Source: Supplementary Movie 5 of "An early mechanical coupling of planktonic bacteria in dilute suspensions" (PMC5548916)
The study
The authors use optical tweezers to hold and move single bacteria in dilute liquid cultures of several species, and test whether planktonic cells move independently of each other.

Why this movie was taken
It is one of a series applying the same test to different species, here Pseudomonas fluorescens (no mutant or genetic label is mentioned), grown in LB at 28 °C to OD650 = 0.5. Samples were kept at 4 °C before recording and filmed at room temperature; sodium azide was added to stop the cells swimming. One bacterium is held in an infrared laser trap and moved by hand in different directions and at different speeds. Single greyscale panel from an inverted microscope, no fluorescent marker. The caption says the position of the trap motion is shown; the small red cross is presumably this mark, but the paper does not say so explicitly. Recorded at about 50 frames per second; the playback rate of this file is not stated and no clock is printed. Scale bar 5 µm.

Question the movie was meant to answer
When one trapped bacterium is moved, what do the other bacteria in the field do, if anything, and does this depend on their distance from it?

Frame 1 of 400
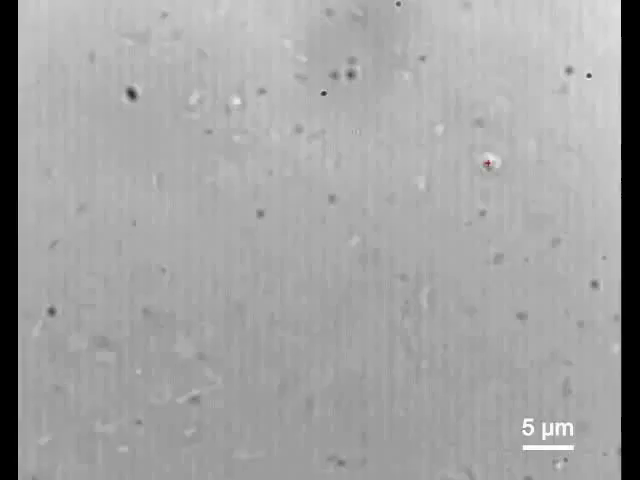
These are planktonic *Pseudomonas fluorescens*, rods about 1 µm wide that normally swim with flagella at the cell pole. The flagellar motors run on ion flow across the inner membrane. Azide blocks respiration and the ATP synthase, so it starves the motors, and any movement now should come from Brownian motion, drift of the medium or an outside force.

The laser trap supplies that force to one cell, presumably the bright one under the cross, which looks compact rather than rod-shaped, probably because a trapped rod tends to stand along the beam. Its neighbours lie scattered at different depths, so some appear dark and sharp and others pale and blurred; some of the smallest specks may be debris. The nearest ones are about 4–5 µm away in projection, with no visible material between them and the trapped cell.

That gap does not prove independence, because flagella, pili, extracellular DNA or thin polysaccharide would be invisible without a label. Moving the trapped cell tests for such links. Free neighbours should feel only viscous flow, which weakens with distance and stops almost as soon as the cell stops. Tethered ones could be towed over longer distances, unevenly, or spring back. A single frame shows only the starting arrangement, with no response yet to judge.

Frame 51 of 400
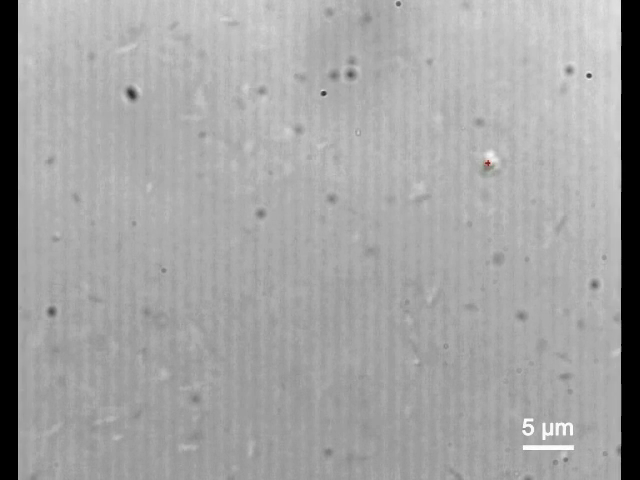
The trap has not moved yet, so this interval, about one second if the file keeps the recording rate, shows how the cells behave before any pull. The trapped cell stays at the cross while its bright part shifts slightly around it, probably because thermal motion rocks and tilts it within the beam.

Several free rods wander by up to about a micrometre, turn, or fade as they leave the focal plane, without a shared direction. That fits Brownian motion with the motors stopped, and argues against strong bulk flow. Some cells that seem new may only have been hidden by heavy compression in the first frame.

Many of the dark round spots have not moved at all, including one of the nearest "neighbours" about 4 µm from the trap. Free cells this size should diffuse visibly, so I was wrong to count these as suspended neighbours: they are probably dirt in the optics or material stuck to the glass. Only the wandering rods can report on coupling.

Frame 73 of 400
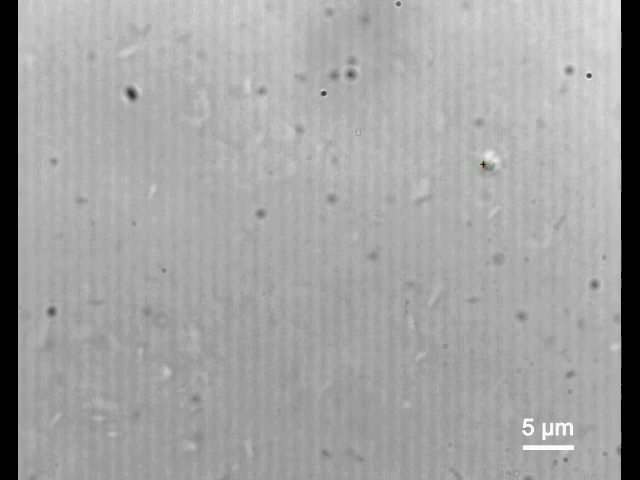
The pull is only now beginning. The cross holds still for most of the interval, then steps about 0.5 µm sideways at its end, while the bright body of the trapped cell has barely followed. A held cell normally follows its trap within milliseconds, so this lag probably means that the marker is slightly ahead of the cell, or that the image is updated later than the marker. It is too early to judge a mechanical response.

The free rods still move mainly at random, each by about 0.25 µm along either axis over the interval. On average they also slip about 0.1–0.15 µm in the direction roughly opposite to the cross, mostly before the cross moved. Towing cannot explain motion that came before the pull, so if this small average is real it is a weak drift of the medium; it is too small compared with the Brownian scatter to be sure.

One pale rod has also come into focus about 5 µm from the trapped cell, giving a closer free neighbour to watch.

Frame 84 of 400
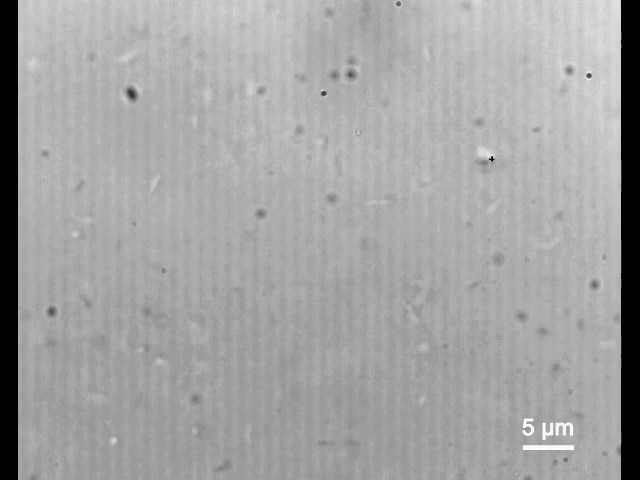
The trapped cell has been dragged about 6 µm sideways, held briefly and brought almost all the way back. The cross leads it by up to 1 µm in both directions and rejoins it at the pause, so the lag reflects drag, marker delay or both. Its speed is uncertain: the file gives about 60–70 µm/s, but in single stroke images even distant cells turn and shift as much as they did over about a third of a second of rest. Time is probably missing between those images, so the real pull is likely nearer 10 µm/s.

The neighbours respond. The free rod about 5 µm away and another that the trapped cell approaches to about 4 µm each move 1.4–1.8 µm with it, against the earlier drift, stay put during the pause, then return. On the return, several cells 5–11 µm away shift 1.2–1.9 µm together while the trap covers about 4 µm.

Returning does not prove elastic tethers, because viscous flow also reverses when the motion does. The near shifts are roughly twice what flow around a 2–2.5 µm wide body should give, and more than for one slim rod, though Brownian motion in the missing time blurs each one. Shifts of about 0.5 µm more than 30 µm away are within that Brownian scatter.

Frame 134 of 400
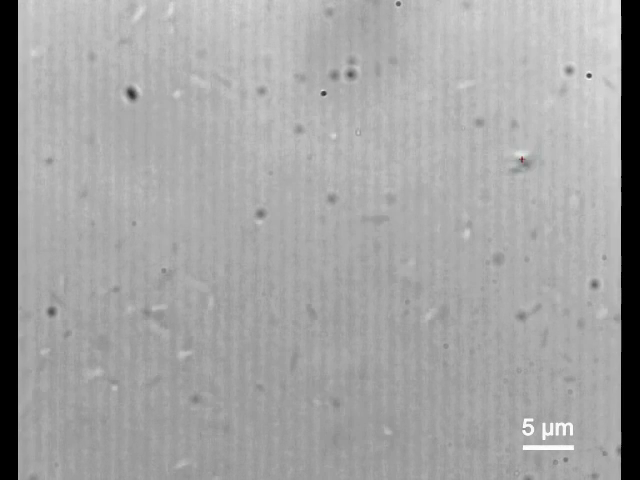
The trapped cell is now swept back and forth along one line, in strokes of about 6–14 µm with short holds between some of them, and the free rods echo it with smaller strokes. The neighbour about 5 µm away moves roughly 1.8 µm with the first 6 µm outward stroke, rests with the load, then moves about 5 µm back with the 14 µm return, and forward again by about as much on the next stroke as the load passes it. Rods 11–15 µm away follow by about 1–1.5 µm, while two bright cells more than 40 µm off barely shift along that line. During the holds all the free cells nearly stop.

The response fades gradually with distance, as viscous flow would. The near rod keeps to about a third of the load's travel, more than dragging one slim rod should give but close to flow around a load 2–2.5 µm wide; extracellular links would add to it. Distant cells also turn and move in all directions during strokes, far more than in a hold of the same length, so each stroke probably hides extra time in which they diffuse.

The trapped body is somewhat wider even when held, so it may have caught a second cell or merely tilted. At least one rod beside a fixed spot hardly moves in the last stroke, so coupling is not shown to be uniform.

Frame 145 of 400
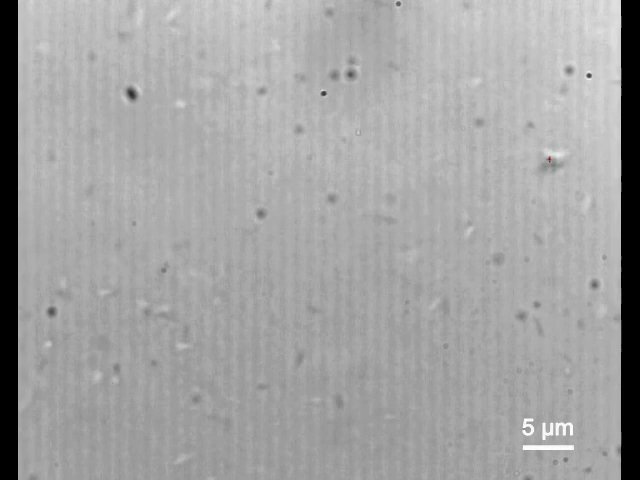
The trapped cell finishes a short stroke of about 2.7 µm along the same line and is then held still, separating motion during the pull from motion after it. A dark rod 3.5–4 µm from the trap travels about 1.5 µm with it and then stays put. New images continue to arrive during this hold of about 0.1 s, and the free cells move less than about 0.1 µm in them. The absence of further creep suits viscous flow, which stops with its source, and argues against a slow, soft tether still pulling. A short tether that tightens at once remains possible, and the hold cannot test recoil because the trap never lets go.

Distance alone does not set the response. Rods about 7, 9 and 16 µm away shift roughly 1 µm along the pull, yet a bright rod also about 9 µm away barely moves. Selective links could do this, but so could differences in depth or nearness to the glass, plus Brownian motion.

The trapped body stays lobed while stationary, so motion blur is now a poor explanation. It is only about 0.8 µm longer along the pull than before the first stroke, and no wider across it, so a tilt of the same cell explains this as well as a second captured cell or extracellular material.

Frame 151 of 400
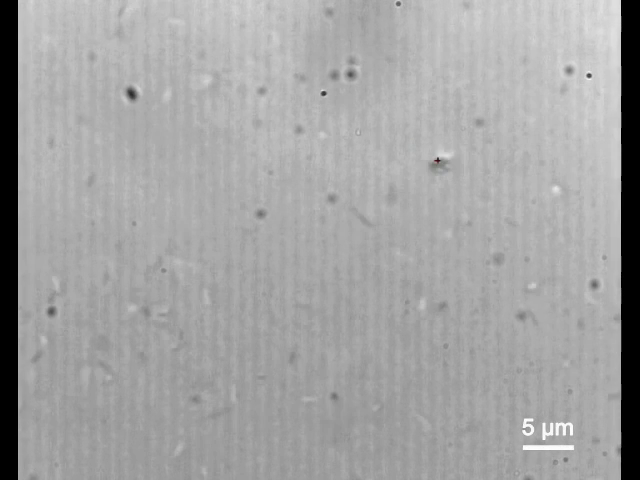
The trapped cell makes a net move of about 11 µm back across the field, and free rods behind, beside and ahead of it move the same way. A bright cell trails it by about 3 µm while their separation grows from 6 to 12 µm; a rod initially 18 µm ahead also moves 1.8 µm and turns. A simple tether to the approaching cell would slacken rather than push that rod, so viscous flow, perhaps through a continuous matrix, explains it better.

The trailing bright cell and a close dark rod drift toward the line of travel, as the medium behind a dragged body would carry them. A 3 µm advance is more than one slim rod should cause at these distances, but not far from flow around a load 2–2.5 µm wide once random motion is allowed for. One cell over 30 µm away shifts about 1.4 µm, others less; the cells there change all at once in each stroke image, so time is probably missing and diffusion alone could produce much of this.

The apparent pauses within the stroke are repeated images, since each picture lasts two or three frames. The hold before it was different, because it contained several new pictures in which the cells stayed put, so its lack of recoil still counts as weak evidence against slow tethers.

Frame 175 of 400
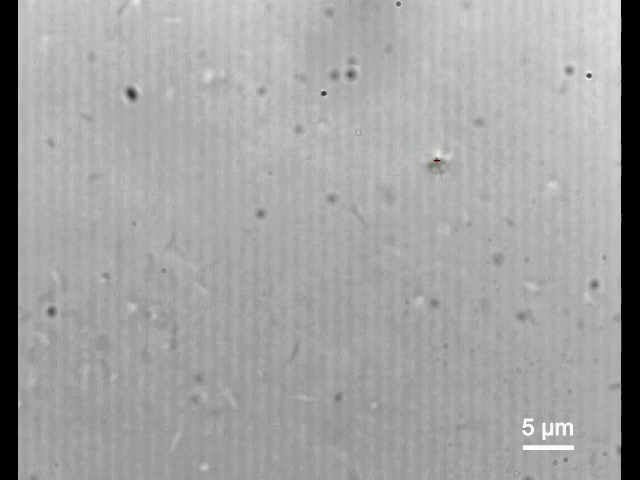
The trap now holds its load still for about half a second at the recording rate, and the free rods fall back to small, individual movements. The bright cell that trailed the last stroke, now about 12 µm from the trap, moves less than 0.5 µm and is not reeled in. The slender rod about 9 µm away shifts by a similar amount and turns. A darker cell about 14 µm away moves roughly 0.8 µm, mostly late in the hold rather than just after the stop. These steps suit Brownian motion plus weak drift, although several nearby cells do creep the way the trap last moved.

Free cells keep moving a little at every new image, so the hold is real. With no obvious recoil or sustained pull, viscous coupling is favoured over a slow elastic network, though slack or fast-relaxing links remain possible. The trapped body changes its bright and dark parts slightly, consistent with a cell, or a cell with something attached, rocking in the beam.

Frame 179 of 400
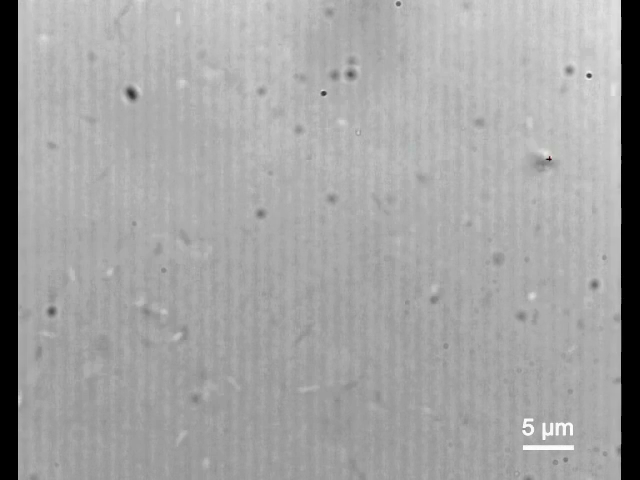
The trapped load is driven another 11 µm along the same line within two new images, and the suspended cells start moving with it again, so the coupling needs active motion. The apparent mid-stroke stop freezes every cell and is a repeated image.

The slender rod 9–10 µm behind moves about 2.5 µm, mostly forward but also toward the line of travel. A bright cell 14 µm to the side moves 1.4 µm forward and a similar amount inward. Forward plus inward motion is what the medium behind a dragged body should do, whether it is a viscous liquid or a soft continuous matrix. A bright cell 12 µm ahead moves about 1.7 µm forward before fading, probably out of focus, and a slack tether could not push it.

Not every cell fits: one rod 13–14 µm away barely advances, shifting about 1 µm outward as it becomes compact, perhaps by tipping end-on. Several cells over 30 µm behind advance roughly 1 µm. Cells throughout the field have changed as much as in several tenths of a second of rest, so the stroke probably took far longer than the 0.1 s it occupies here, and random motion added to a weak flow can account for shifts of that size.

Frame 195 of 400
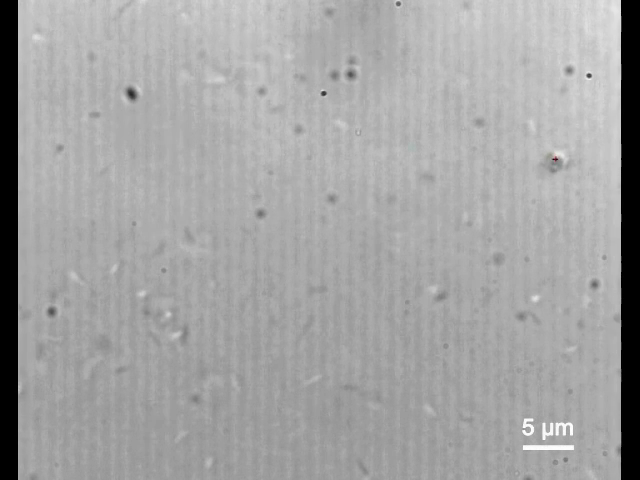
The trapped load completes its stroke and is then held for roughly 0.2 s at the recording rate. The cross advances only about 0.6 µm more, while the lobed body closes its gap, moving about 1 µm. Its trailing edge no longer lags once the trap stops, as expected for an object held back by drag, though marker delay could contribute.

The nearest clear free rod, about 4 µm from the load, moves forward roughly 0.4 µm as the stroke ends, then only tilts and shifts slightly toward the line of travel. Viscous flow around an enlarged load could explain that. A darker cell about 18 µm away shifts at least as much, about 0.6 µm, more than flow predicts; because its light and dark parts rearrange, some of this may be rotation.

Neither cell is obviously towed onward or springs back. Distant rods show small, mixed shifts, fitting Brownian motion plus drift. This short hold again gives no sign of slow elastic recoil, but cannot exclude slack or rapidly relaxing links.

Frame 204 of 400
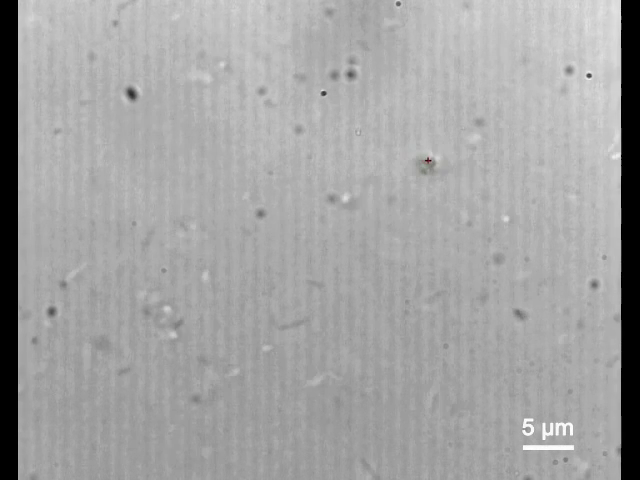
The trapped load reverses and runs about 12.5 µm back along its line, in long steps at first (roughly 9 µm within two new images), then shorter ones. Its body lags the cross most over the long steps, as drag predicts. The true speed is unknown, because cells everywhere change between these images as if several tenths of a second had passed.

The nearest rod gives the clearest test so far. It starts about 2 µm ahead and 3 µm to the side, moves forward as the load approaches, is overtaken, then follows, travelling about 5.6 µm and 1.1 µm inward. It moves roughly half as far as the load in both phases and slows with it. A simple tether could not push it at first, whereas viscous flow around a load 2–2.5 µm wide could explain most of its movement.

A dark cell initially 13 µm ahead appears pushed about 4 µm before fading, and a bright cell 14 µm to the side moves about 2 µm inward. Both exceed my flow estimate; diffusion in the missing time, drift or an invisible matrix could each contribute. Cells over 30 µm away shift only about 0.5 µm or less, so coupling still weakens with distance.

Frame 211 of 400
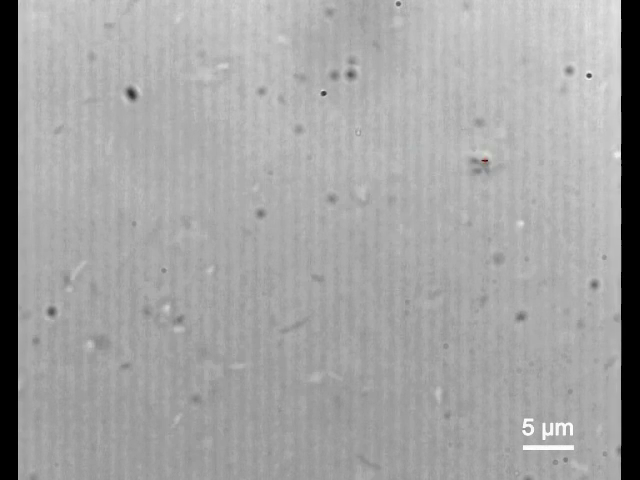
The trap reverses after a brief stop and carries its load about 5.5 µm back, and free cells on both sides follow. The bright cell about 9 µm behind and to one side moves roughly 1.6 µm forward and 0.5 µm toward the line of travel, while losing contrast, probably by tilting or leaving focus. A small bright cell about 9 µm ahead moves about 1.5 µm forward and 0.5 µm outward. Inward behind and outward ahead is the pattern viscous flow around a dragged body should make. Both shifts are nearly twice my estimate for this load, so unseen links or matrix remain possible.

The close rod that followed the last stroke now lies ahead of the load and can no longer be followed with confidence; it may have been pushed forward or lost focus.

The whole stroke appears between consecutive images, and distant cells change abruptly too, so time is probably missing and the true speed is unknown. The stop before it, about 0.1 s, does contain new images, in which free cells shift less than about 0.1 µm without springing back. The load shows several dark lobes trailing the cross, which could be a tilted, lagging cell or captured material.

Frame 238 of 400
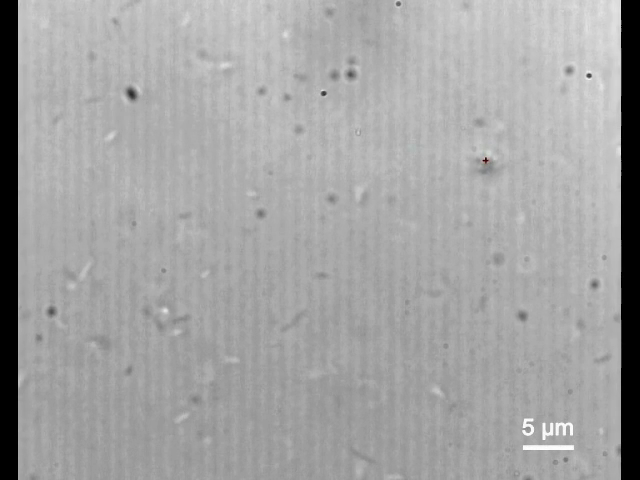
The trap holds its load still for about half a second at the recording rate, and the free rods return to Brownian rocking and small displacements. Cells keep shifting gradually throughout, so this is a genuine hold rather than repeated images. The bright cell about 7 µm from the load moves only about half a micrometre as it fades, probably leaving focus, and a rod 12 µm away mostly reorients. Cells over 30 µm away move about 0.5–0.7 µm, some one way and some another, so random motion alone can produce shifts of the size I earlier found puzzling at that distance.

The trailing dark lobes draw in beneath the cross early in the hold, as drag on the load ceases, leaving a broad but more compact body. Some of its earlier lobed shape was therefore probably lag or tilt. At rest it is less than 1 µm wider than before the first pull, so captured material is possible but not needed.

No neighbour is visibly reeled in or springs back. That again favours viscous flow over slow elastic links, but slack or quickly relaxing connections could still go undetected.

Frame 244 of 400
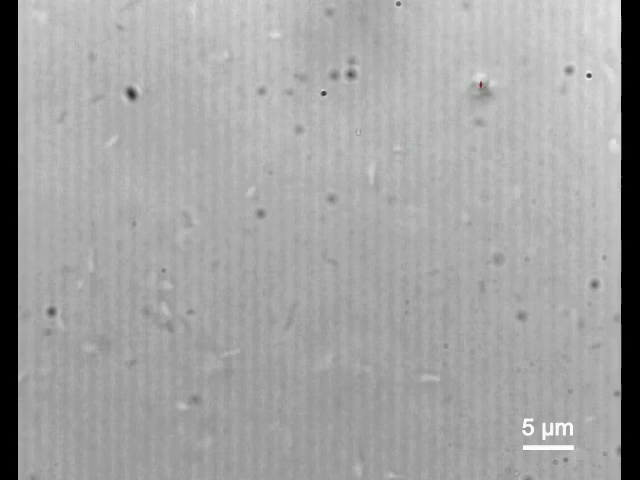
The trap drives its load about 7.5 µm in shortening steps of roughly 4, 2 and 1.5 µm, and free cells advance with each one. The intervening stops freeze every cell, so they are repeated images.

The bright rod 13 µm to the side and slightly behind moves about 2.1 µm forward and 1.1 µm toward the line of travel. A curved dark rod 20 µm away, diagonally behind, moves about 1.4 µm forward and also inward. The direction suits flow behind a dragged body, but both move three to four times further than I expect even for a load 2.5 µm wide. Such single cells are weak evidence for an extracellular network, because time is probably missing from each step and diffusion over it adds several tenths of a micrometre in any direction. Position matters too: a cell 23 µm behind advances over 1 µm, while one at similar distance to the side barely moves.

The rearmost dark lobe seen mid-stroke is a fixed spot the load passes over, so earlier lobes may overstate any captured material.

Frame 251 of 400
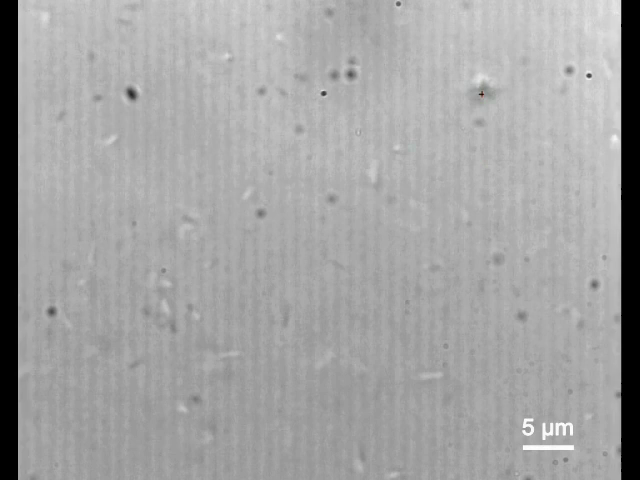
The trap first holds its load for about 0.1 s, then just starts to reverse: the cross steps back about 1 µm along the last path, while the bright part of the load has moved no more than about 0.3 µm. Drag on the load could cause this lag, but the marker may again be ahead of the image. During the hold new images still arrive, and the free cells shift by less than about 0.1 µm without springing back along the last stroke.

The free rods show no clear shared response to the small step itself. The bright rod about 14 µm from the load, probably the one that advanced about 2 µm in the last stroke, stays within about 0.2 µm of where it stopped. The curved dark rod roughly 23 µm away shifts about 0.8 µm, partly backward, while a bright cell 14 µm to the other side shifts about 0.5 µm forward as its shape changes. These mixed shifts appear together in the last image, so some time is probably missing there, and Brownian motion and tilting probably explain them. The lack of a general spring-back favours flow over slow, stretched links, only weakly because the hold is short and the load stays in the trap.

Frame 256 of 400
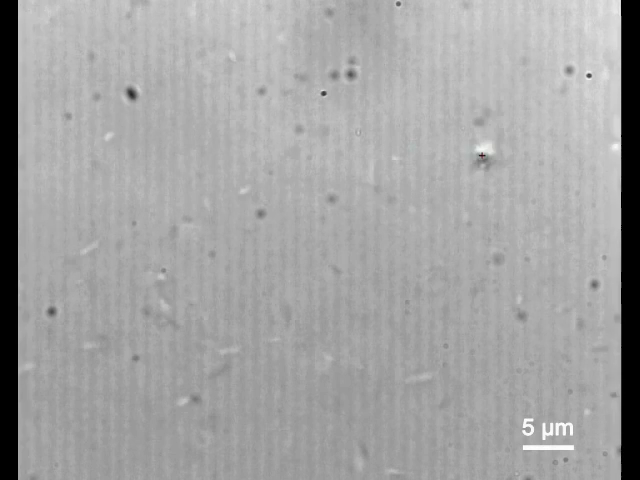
The trap drives its load about 6 µm back along its last path, and the nearest trackable free cells follow in part. The small bright cell 8–10 µm to one side advances about 1 µm, and the bright cell 13 µm to the other side about 0.7 µm, mostly in the first 4.5 µm of the pull. The stop before the final 1.5 µm is a repeated image. With a load about 2.5 µm wide, viscous flow would account for much of this motion without links.

The bright rod about 13 µm away that advanced in the earlier stroke now barely shifts as it fades, probably tilting or leaving focus. A bright cell about 23 µm to the side slips slightly backward. A rod roughly 25 µm ahead slides 1.2 µm along its own axis, almost across the pull. Drift or thermal motion probably explains this better than towing, so any network here transmits force weakly or selectively.

The dark spot uncovered behind the load is fixed. A fainter body beside it could be a cell in the wake or compression residue.

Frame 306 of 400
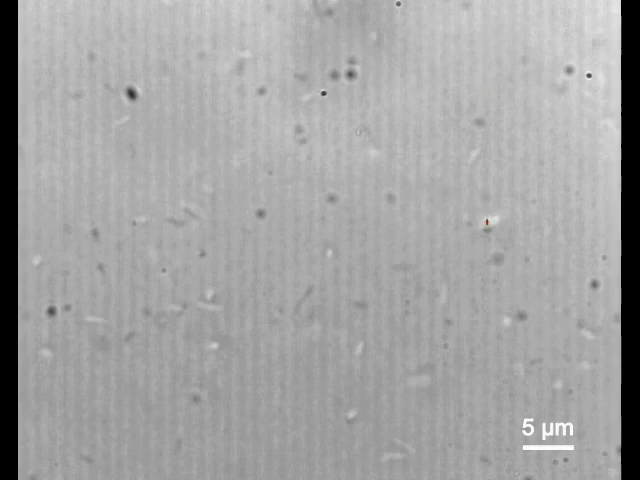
The trap drives its load about 8 µm along its path, holds, pulls it back about 15 µm, pauses, returns it about 16 µm, and finally draws it back about 3 µm, and free cells echo the reversals. A small bright cell about 9 µm to one side advances 1.5 µm, barely changes during the hold, then moves back roughly 3 µm. Another, about 8 µm away when the pull-back starts, follows by about 3.5 µm and is probably the cell that returns by about 3 µm. Reversible shifts like these suit viscous flow, though they again slightly exceed my estimate, so unseen links remain possible.

The faint body noted in the wake was probably a real cell: it follows the first stroke by about 2.5–3 µm and is probably the rod seen clearly later.

That rod, 6–8 µm behind the load, gives a direct reversal test at the end: it follows the last few micrometres of the return by about 1.5 µm, stays put during the short stop, then moves back about 1 µm when the trap does. Its small net advance is therefore two opposite responses, not creep or recoil during a hold. The load finally looks slimmer, so it may have shed captured material or simply tilted.

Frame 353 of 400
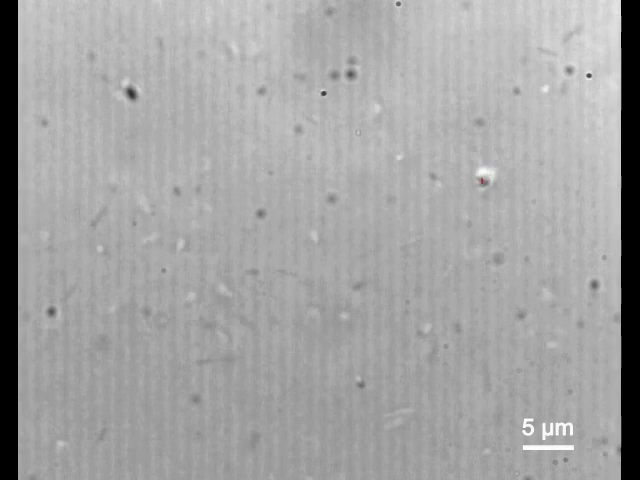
The trap sweeps its load about 12 µm out, 14 µm back, 8 to 9 µm out again, then 2 µm back, and the suspended cells follow less with distance. In the first stroke, a bright rod 8 µm away, behind and to the side, advances about 3.5 µm and also inward; a bright cell about 16 µm to the side advances about 1.6 µm.

A dark cell 5–6 µm away moves about 2.6 µm with the latter part of the return, then retraces it. Such reversibility fits viscous flow, but the shift is about twice my estimate, so unseen matrix remains possible. The final 2 µm step hardly moves it, which argues against a tight tether.

Two cells roughly 23–24 µm away advance on outward strokes but barely return, gaining 3 µm or more. Drift in the outward direction, added to weak coupling, probably explains this.

The load is broad again, so its slimmer shape was probably tilt rather than shed material.

